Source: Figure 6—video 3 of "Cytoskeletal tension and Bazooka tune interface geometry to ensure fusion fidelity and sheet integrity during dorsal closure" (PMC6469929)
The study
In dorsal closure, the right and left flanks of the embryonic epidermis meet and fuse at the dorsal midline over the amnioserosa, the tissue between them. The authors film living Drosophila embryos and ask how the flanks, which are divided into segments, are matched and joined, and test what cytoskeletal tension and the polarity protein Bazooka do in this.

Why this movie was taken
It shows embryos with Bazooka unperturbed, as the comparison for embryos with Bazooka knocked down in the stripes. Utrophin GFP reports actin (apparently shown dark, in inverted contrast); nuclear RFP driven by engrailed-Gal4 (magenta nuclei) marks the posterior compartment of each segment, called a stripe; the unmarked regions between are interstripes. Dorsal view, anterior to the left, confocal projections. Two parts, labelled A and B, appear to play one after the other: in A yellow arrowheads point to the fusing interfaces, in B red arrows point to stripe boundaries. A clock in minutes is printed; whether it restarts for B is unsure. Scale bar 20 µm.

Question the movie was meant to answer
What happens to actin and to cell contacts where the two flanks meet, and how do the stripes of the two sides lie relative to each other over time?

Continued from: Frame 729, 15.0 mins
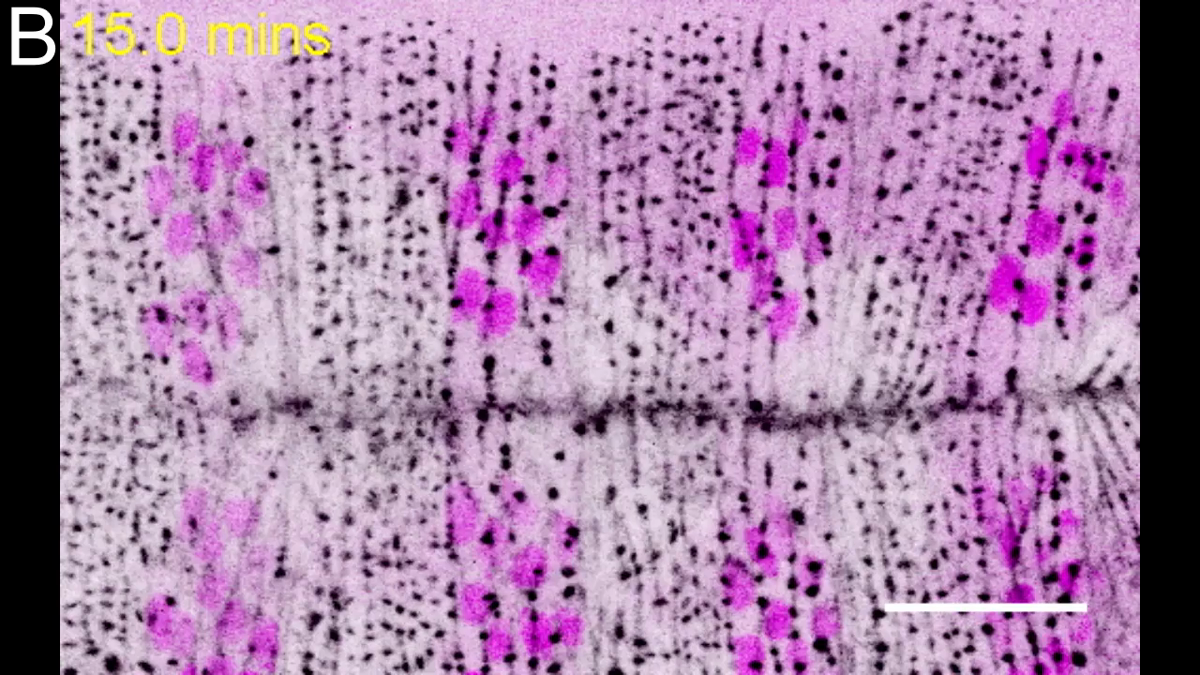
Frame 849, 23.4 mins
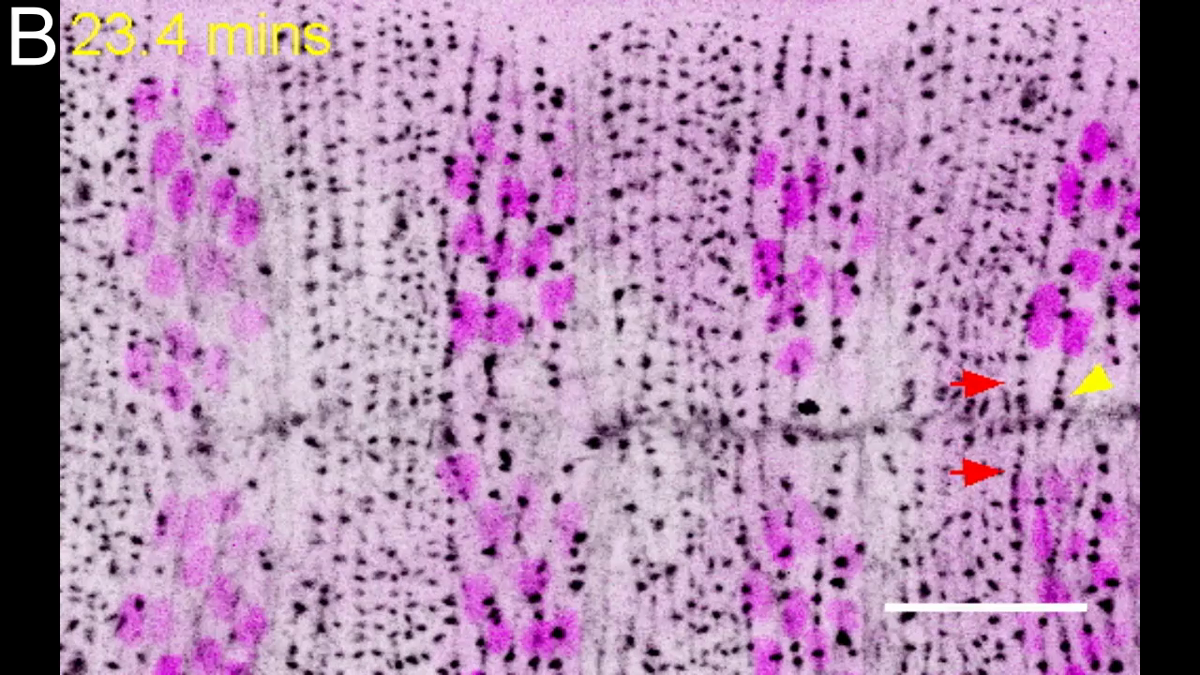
The embryo keeps releasing its closure stretch while seam actin clears patch by patch. Facing engrailed-marked nuclei approach by about 4 µm at the first and third stripes and about 3 µm at the second and fourth, while first and fourth stripes move about 6–7 µm further apart along the body axis. Cells are probably still shortening across the midline as the tissue lengthens.

Utrophin-GFP-marked actin is largely gone from the seam across the first and second stripes, yet persists as a thinner, wavy line from behind the second stripe through the third. Surrounding puncta stay dense, so this loss is local. The waviness suggests falling seam tension. Rows of actin rods sharpen beside the seam just ahead of the fourth stripe, perhaps hair or denticle precursors.

At the third stripe, a compact focus sits in the seam from about 16 minutes and holds its place while the tissue drifts posteriorly; in the last minute it leaves the seam, ending about 2 µm above it. It resembles part A's mobile focus, and its identity is equally uncertain.

The fourth-stripe boundaries marked by red arrows remain opposite within about a cell width, although both halves moved roughly 4 µm posteriorly. This supports firm joining.

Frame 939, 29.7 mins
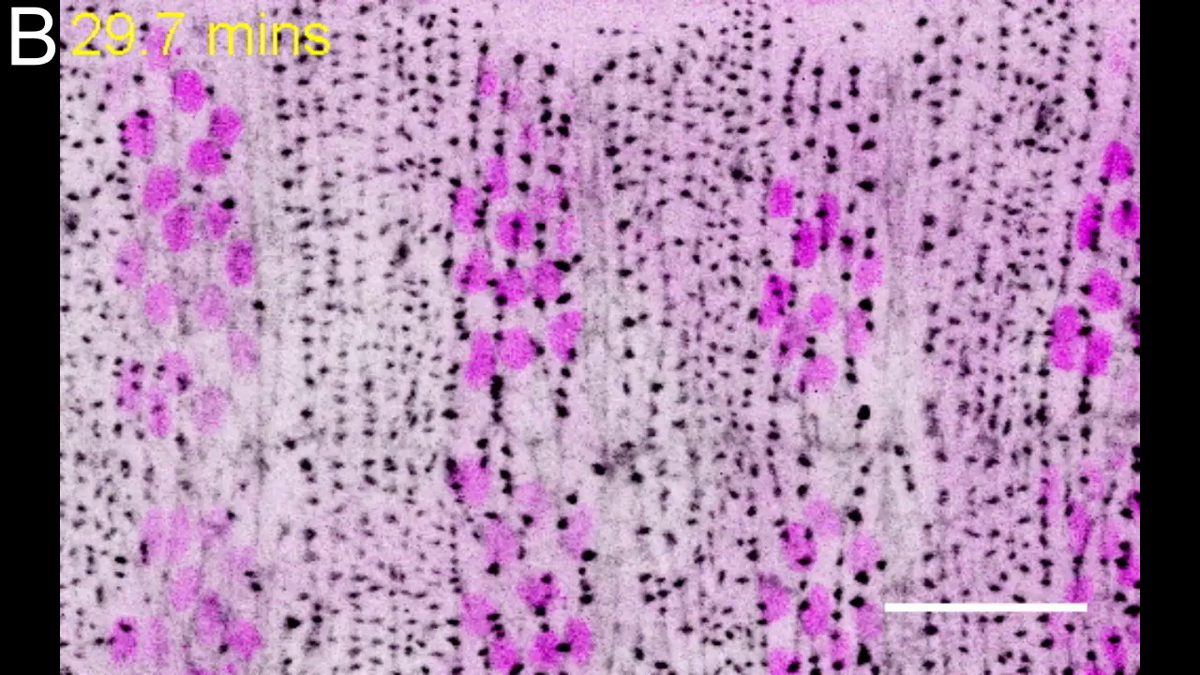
The fused epidermis is losing the last continuous cable actin and coming to look like ordinary, patterned tissue. The wavy Utrophin-GFP-marked line from behind the second stripe through the third thins from about 26 minutes and is mostly gone by 29.7, leaving a clump behind the second stripe and faint fragments. Puncta stay dense, so this is probably local disassembly.

Closure stretch is still being released, apparently more slowly along the body axis: the first and fourth stripes separate by only about 3 µm. Facing engrailed-marked nuclei approach by about 2–3 µm at the second and third stripes as the seam drifts toward the lower flank.

Large, sparse puncta in the stripes and finer, crowded ones in the interstripes now continue across the former seam in nearly matching columns. This independent actin pattern supports cell-width matching that survived relaxation.

The compact focus shifts back and forth, ending about 3 µm posterior to its neighbouring tissue. It therefore seems mobile rather than anchored to either flank, as in part A.

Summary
Dorsal closure draws two epidermal flanks over the amnioserosa, using actin cables at the leading edges, amnioserosa contraction (both known from other work) and zippering from the canthi. In part A the anterior canthus moves posteriorly, the Utrophin-GFP-marked amnioserosa outlines fade by about 13.5 minutes, and the visible opening is gone by about 15.3. Part B, probably another embryo, zippers from both ends; a last pinhole closes between 9.3 and 9.9 minutes. In both, the cables merge into a dense seam that outlasts closure by minutes, then thins and breaks up, generally oldest parts first but patchily. Facing engrailed-marked nuclei approach each other in already fused tissue from the start of A (about 8 µm at the second stripe by 17.4), and still do so at 35.7 minutes in A and 29.7 in B, while the first and fourth stripes part along the body axis. Cells probably shorten across the midline as closure stretch is released. By the end of B the seam is nearly clear of concentrated actin and the epidermis looks continuous. Displacements at 17.7–18.0 (A, which also includes a turn of the field by about 6°) and 14.7–15.0 (B) are too large for the printed interval, so clearing rates across them are unreliable.

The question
Partly answered. Actin is clear: two cables join (A, 0.0–17.4; B, 3.6–11.4), then seam actin pales and breaks up (A, 11.4; B, 14.7–29.7), although part of A's posterior seam is still dense at 35.7. Contacts are less clear. Short, stepped interfaces replace the band in places (A, 9.0, 13.5 and 19.8), suggesting separate cell contacts, but no junction marker proves maturation. Stripes face each other before contact, meet within about a cell width (B, 3.6–11.4) and stay in register through relaxation (B, 23.4–29.7). Part A agrees, but mostly from nuclei. Exact boundary matching is hidden while actin is dense. These parts alone cannot show Bazooka's role.

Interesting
1. Fused tissue narrows across the midline and lengthens along the body axis in both parts, beginning before the last opening seals. Epidermal cells are known to elongate toward the amnioserosa during closure, under rising tension (PMC9148979), so this could be elastic recoil or active remodelling. Fairly sure of the movement, unsure of the cause. Test: segment membrane-labelled cells, and laser-cut beside the seam at successive times.

2. A compact actin focus appears near the seam in both parts and shifts relative to neighbouring cells; in A it appears to jump about 2.5 µm from one leading edge to the other within 0.3 minutes. It could be a trapped amnioserosa cell, a cable remnant or a migrating cell such as a haemocyte. Its presence is certain, its identity is not. Test: film in depth with amnioserosa, haemocyte and membrane markers.

3. By 29.7 minutes in B, stripes carry larger, sparser actin puncta than interstripes, and these columns continue across the seam. Compartments may pattern hair or denticle precursors before or independently of fusion. Moderately sure of the pattern. Test: label precursors, follow them to cuticle, and compare deliberately mismatched seams.

